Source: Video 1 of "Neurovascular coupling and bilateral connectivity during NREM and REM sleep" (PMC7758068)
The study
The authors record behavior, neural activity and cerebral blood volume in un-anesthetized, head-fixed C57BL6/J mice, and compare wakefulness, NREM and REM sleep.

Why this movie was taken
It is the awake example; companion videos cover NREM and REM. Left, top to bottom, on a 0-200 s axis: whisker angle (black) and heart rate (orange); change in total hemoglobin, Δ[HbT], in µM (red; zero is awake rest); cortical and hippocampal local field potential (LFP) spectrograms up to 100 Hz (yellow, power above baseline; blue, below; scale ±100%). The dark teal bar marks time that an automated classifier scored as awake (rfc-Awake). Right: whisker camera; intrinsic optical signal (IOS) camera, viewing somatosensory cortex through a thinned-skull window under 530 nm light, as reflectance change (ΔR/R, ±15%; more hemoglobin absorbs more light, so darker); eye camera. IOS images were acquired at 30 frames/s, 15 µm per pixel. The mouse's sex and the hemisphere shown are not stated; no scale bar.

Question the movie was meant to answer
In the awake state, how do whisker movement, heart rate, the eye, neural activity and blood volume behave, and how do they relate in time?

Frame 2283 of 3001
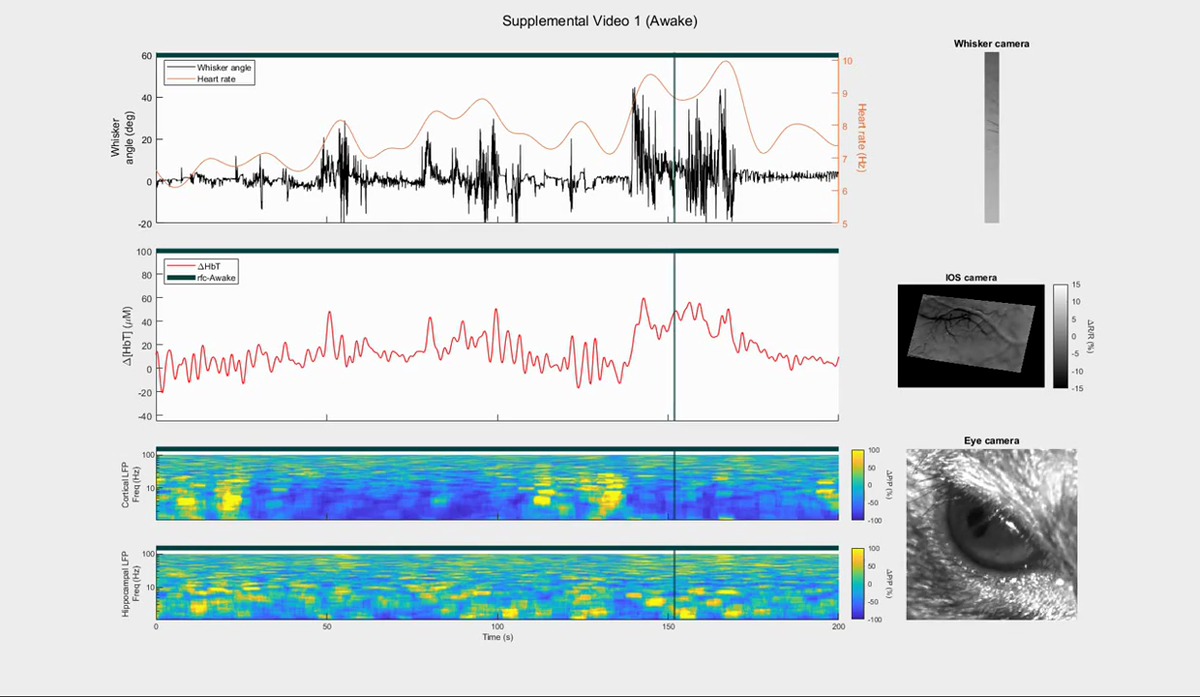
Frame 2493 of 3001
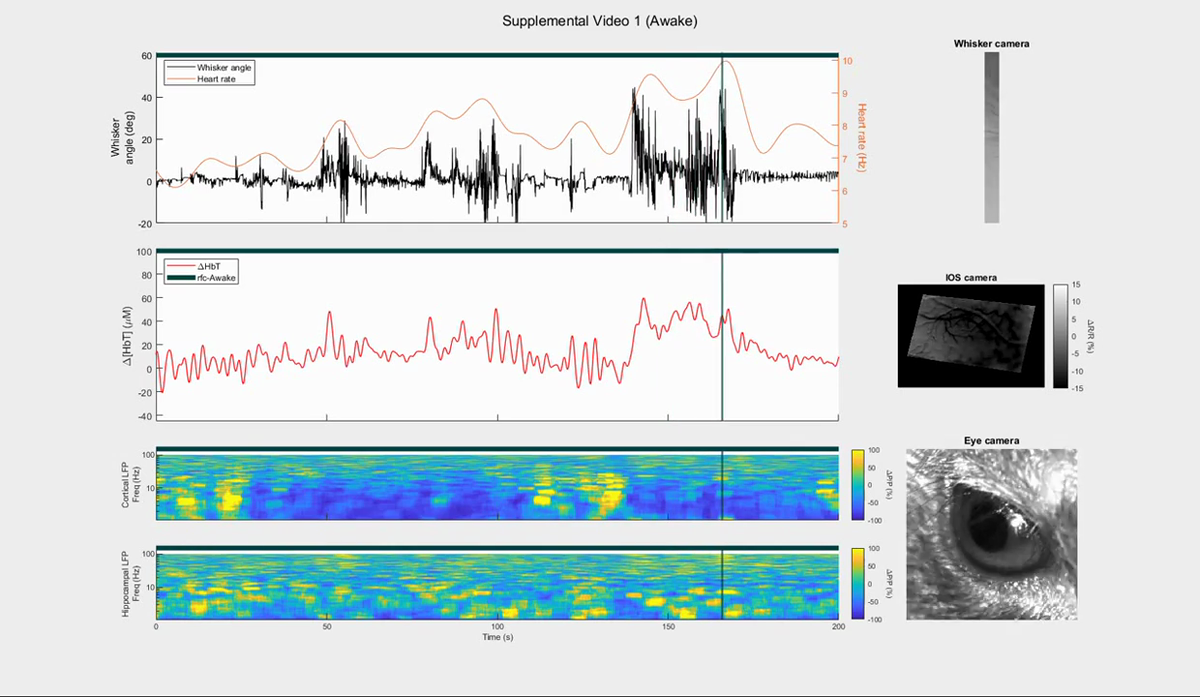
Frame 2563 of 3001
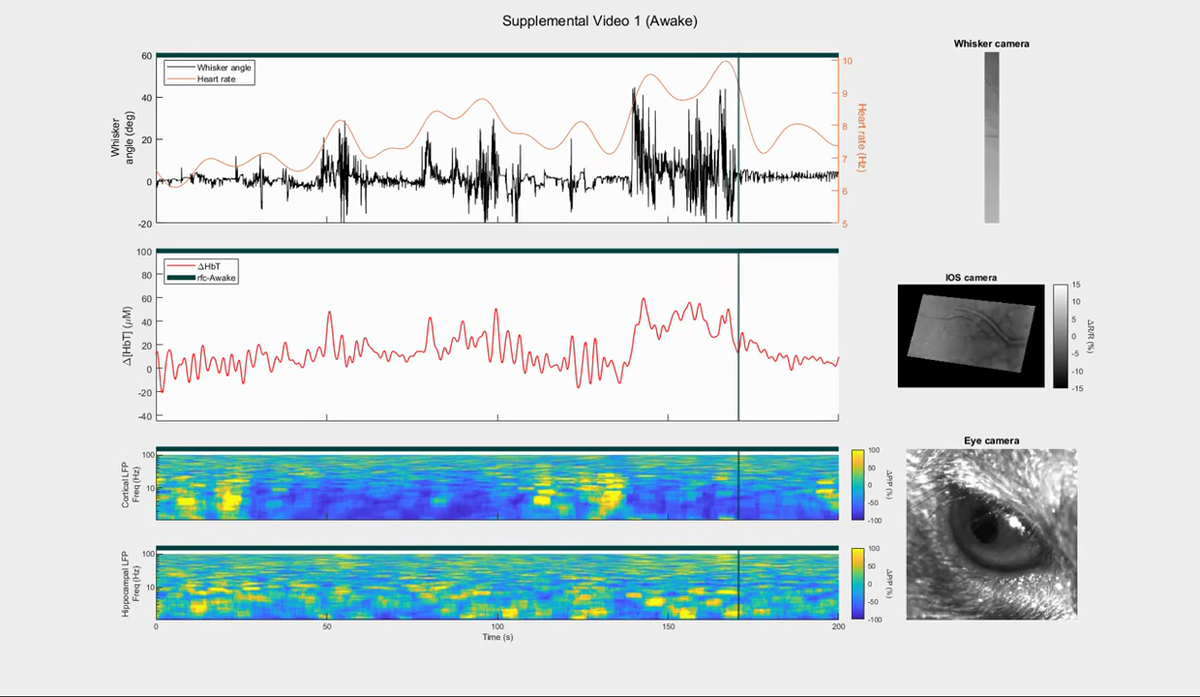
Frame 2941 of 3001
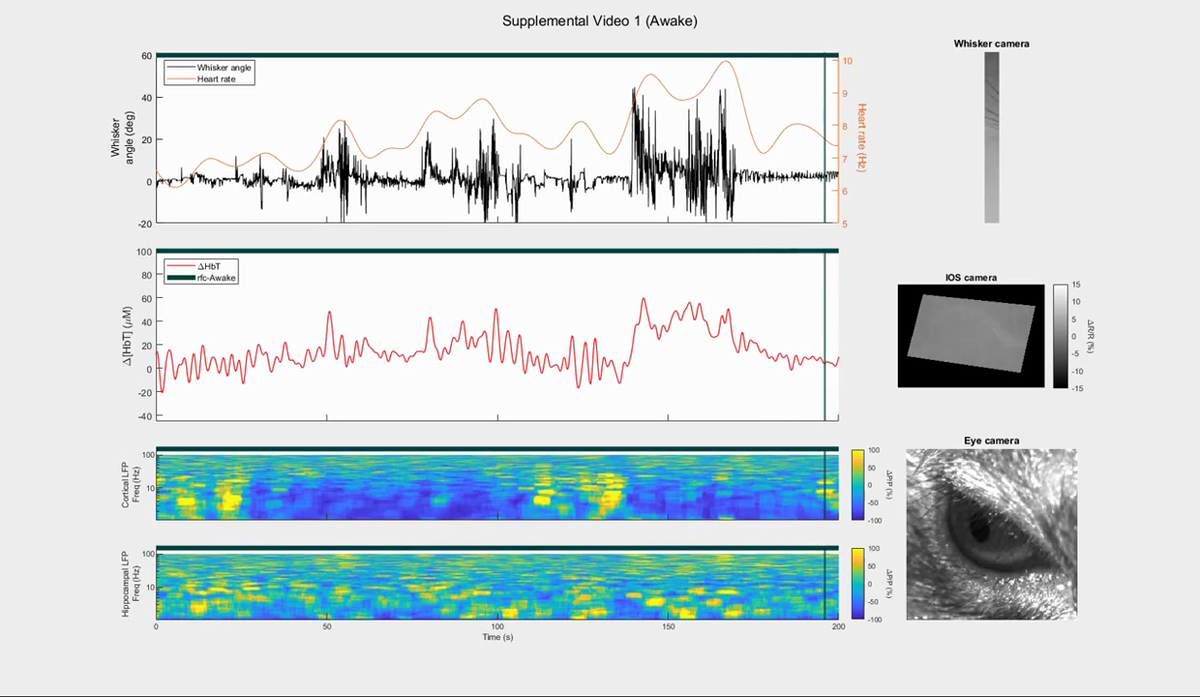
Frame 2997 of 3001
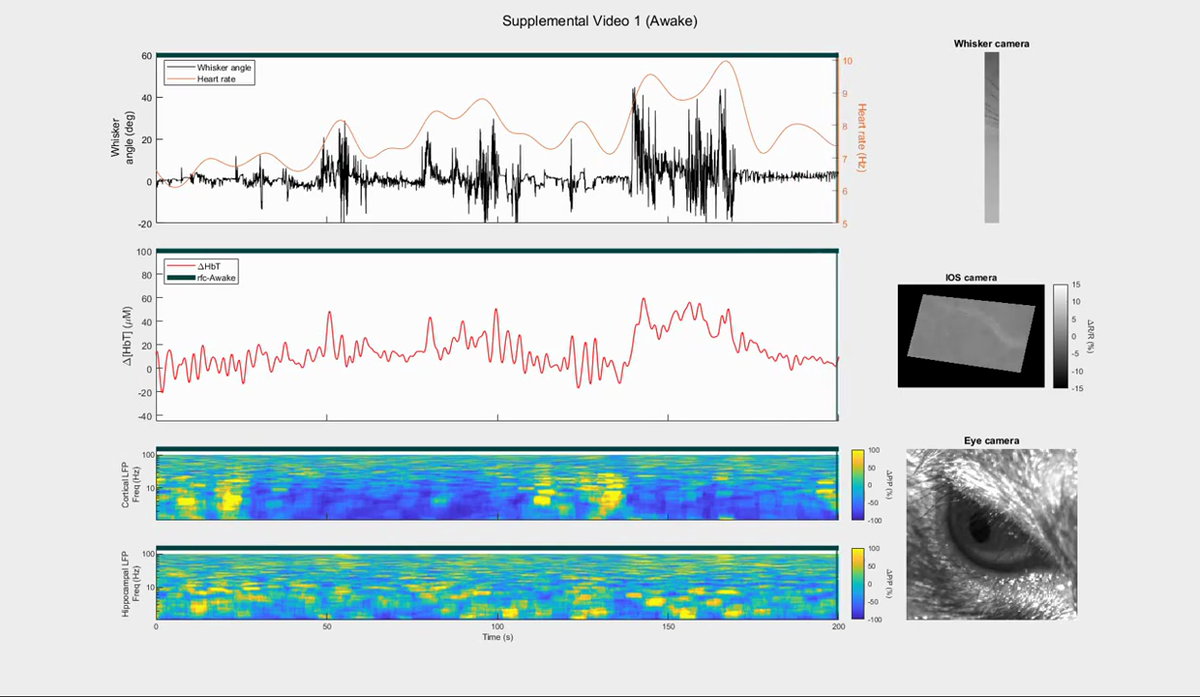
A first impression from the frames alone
Cortical desynchronization outlasts movement, pupil narrowing and blood drainage by more than 20 s, but not after every bout. Seen: whisking stops near 170 s, the pupil narrows by 171 s and Δ[HbT] falls to about 6 µM by 182 s, yet low-frequency cortical power stays suppressed until about 193 s. It also stays largely suppressed through the quiet of about 57-77 s. After the 80-106 s bout, however, it strengthens by about 110-116 s. Inference: cortical state has a memory that neither the pupil nor blood volume reports, perhaps a slowly decaying neuromodulator or different transmitters controlling cortex and pupil.

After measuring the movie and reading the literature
Cortex stays alert after whisking stops
After one long whisking bout a mouse's cortex kept its alert pattern for over 20 seconds of stillness, most likely because the mouse simply stayed awake and attentive: the pupil reported this only partly, while blood volume was higher and steadier than in drowsy stillness.

The tests that would settle this cannot be run here: EMG or body pressure during the still period, and many bout offsets. What follows is one mouse, 200 s, three or four offsets.

The cortical lag is real. Whisking ended at 169.5 s, yet cortical 1-4 Hz power stayed at -65% (171-182 s) and -56% (182-193 s). Power in 4-14 Hz recovered 24.7 s after offset, and 1-4 Hz crossed -40% at 27.9 s. The quiet of 57-77 s was also suppressed (-78%), whereas after the bout ending near 106 s low frequencies returned within about 5-6 s.

The claim that neither pupil nor blood volume reports this state is half right. The pupil collapsed from about 1340 to 630 pixels within three seconds of 168 s, then stayed at about 450-565. That is wider than in two drowsy-looking periods (236 and 329 pixels) but the same as in a third, 107-120 s (487). Pupil size therefore sorts only 4 of 6 quiet epochs. At matched pupil size, 1-4 Hz power was -1% at 110-120 s and -59% at 174-193 s. Blood volume did differ: in 6 of 6 epochs, suppressed quiet had a higher mean level and smaller slow oscillations than delta-rich quiet. This sorting is post hoc. Second by second, pupil and oscillation size tracked delta power over the whole movie, but no correlate passed a circular-shift test after 100 s alone.

A memory of the bout is not required: suppression began at about 26-28 s, some 20 s before the first large bout, with twitches and a pupil rise.

The best explanation, at about 65%, is that the mouse stayed quietly alert, with drowsy episodes elsewhere. The authors state that their awake class includes drowsy data, and awakeness fades with prolonged stillness. That alertness is an inference. Hidden movement remains possible, since heart rate rose to 8 Hz near 188 s and the whisker line kept a small jitter.

The source paper partly plots the effect: the whisk-triggered average is still suppressed at 10 s, Figure 1 shows awake suppression lasting tens of seconds, and Figure 4 shows it for 30 s after waking. I found no discussion of recovery times. The nearest paper opened is a review linking small, lasting dilations to suppressed low-frequency activity. What is left as new is one pair of post-whisking periods with equal pupils and unequal cortex. No transmitter was measured, so any mechanism is untested.

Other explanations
1. Bout-dependent cortical memory, not reported by the pupil (about 15%). For: longest lag after the strongest bout; the matched-pupil contrast above (one pair); slow drift of 1-4 Hz from about -72% to -52%. Against: suppression preceded the first large bout; blood volume did differ, though it may simply still have been draining (about 17 to 8 µM over 171-193 s). Three or four offsets cannot test a dose rule.
2. Continuing body or small whisker movement (about 15%; could coexist). For: heart rate rose from 7.2 to 8.0 Hz at 182-190 s; whisker-line extent 1.9-2.1 deg against 1.0-1.4 in delta-rich quiet; within-quiet whisker extent vs 1-4 Hz rho -0.69, not shift-tested. Against: eye-camera frame difference 3.0-3.8, like delta-rich 107-137 s (3.3-4.0), though 5-27 s gave 8.3. EMG and pressure not shown, so this rival stays open.
3. Display or analysis effect (about 5% as whole cause). Methods list several windows including 5 s, which would blur edges by about ±2.5 s; scale clipped at ±100%; zero is mean pre-screened rest. It cannot make a lag over 20 s.
4. Pupil error from lid and glint: epoch differences kept their order at three thresholds; unlikely.

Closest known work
Nearest: PMC5854659 (passages opened), review: small lasting dilations with suppressed low frequencies, prolonged constriction with <10 Hz oscillation. Same state relation; differs in being mostly auditory-cortex membrane potential, not whisking offsets. Left as new: one pair of post-whisking periods with equal pupil and unequal low-frequency power.
PMC9395246 (passages opened): three wake states by pupil and movement; no recovery time seen.
PMC5105162 (passages opened): at locomotion offset acetylcholine decays slowly with the pupil, noradrenaline fast. Same offset period; axons, not LFP.
PMC10089924 (passages opened): low-frequency recovery after movement impaired without astrocyte Adra1a; visual cortex; pupil not compared with recovery in passages read.
PMC10238096 (passages opened): ACh and NA axons around whisking offset; no LFP outlasting in passages read.
PMC4425590 (Vinck 2015): could not be opened; a lead from memory only.

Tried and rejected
My first draft said the pupil explains the suppression; the epoch count (4 of 6), the matched-pupil comparison and the late-half shift tests narrowed that. Heart rate as correlate: rho -0.24, p 0.37. Eyelid opening: noisy. Naive p-values replaced by circular shifts. Matching the movie to figures with EMG: no match. Bout-strength rule: too few offsets; the automatic offset list merged bouts, so the 106 s offset was read from a check.

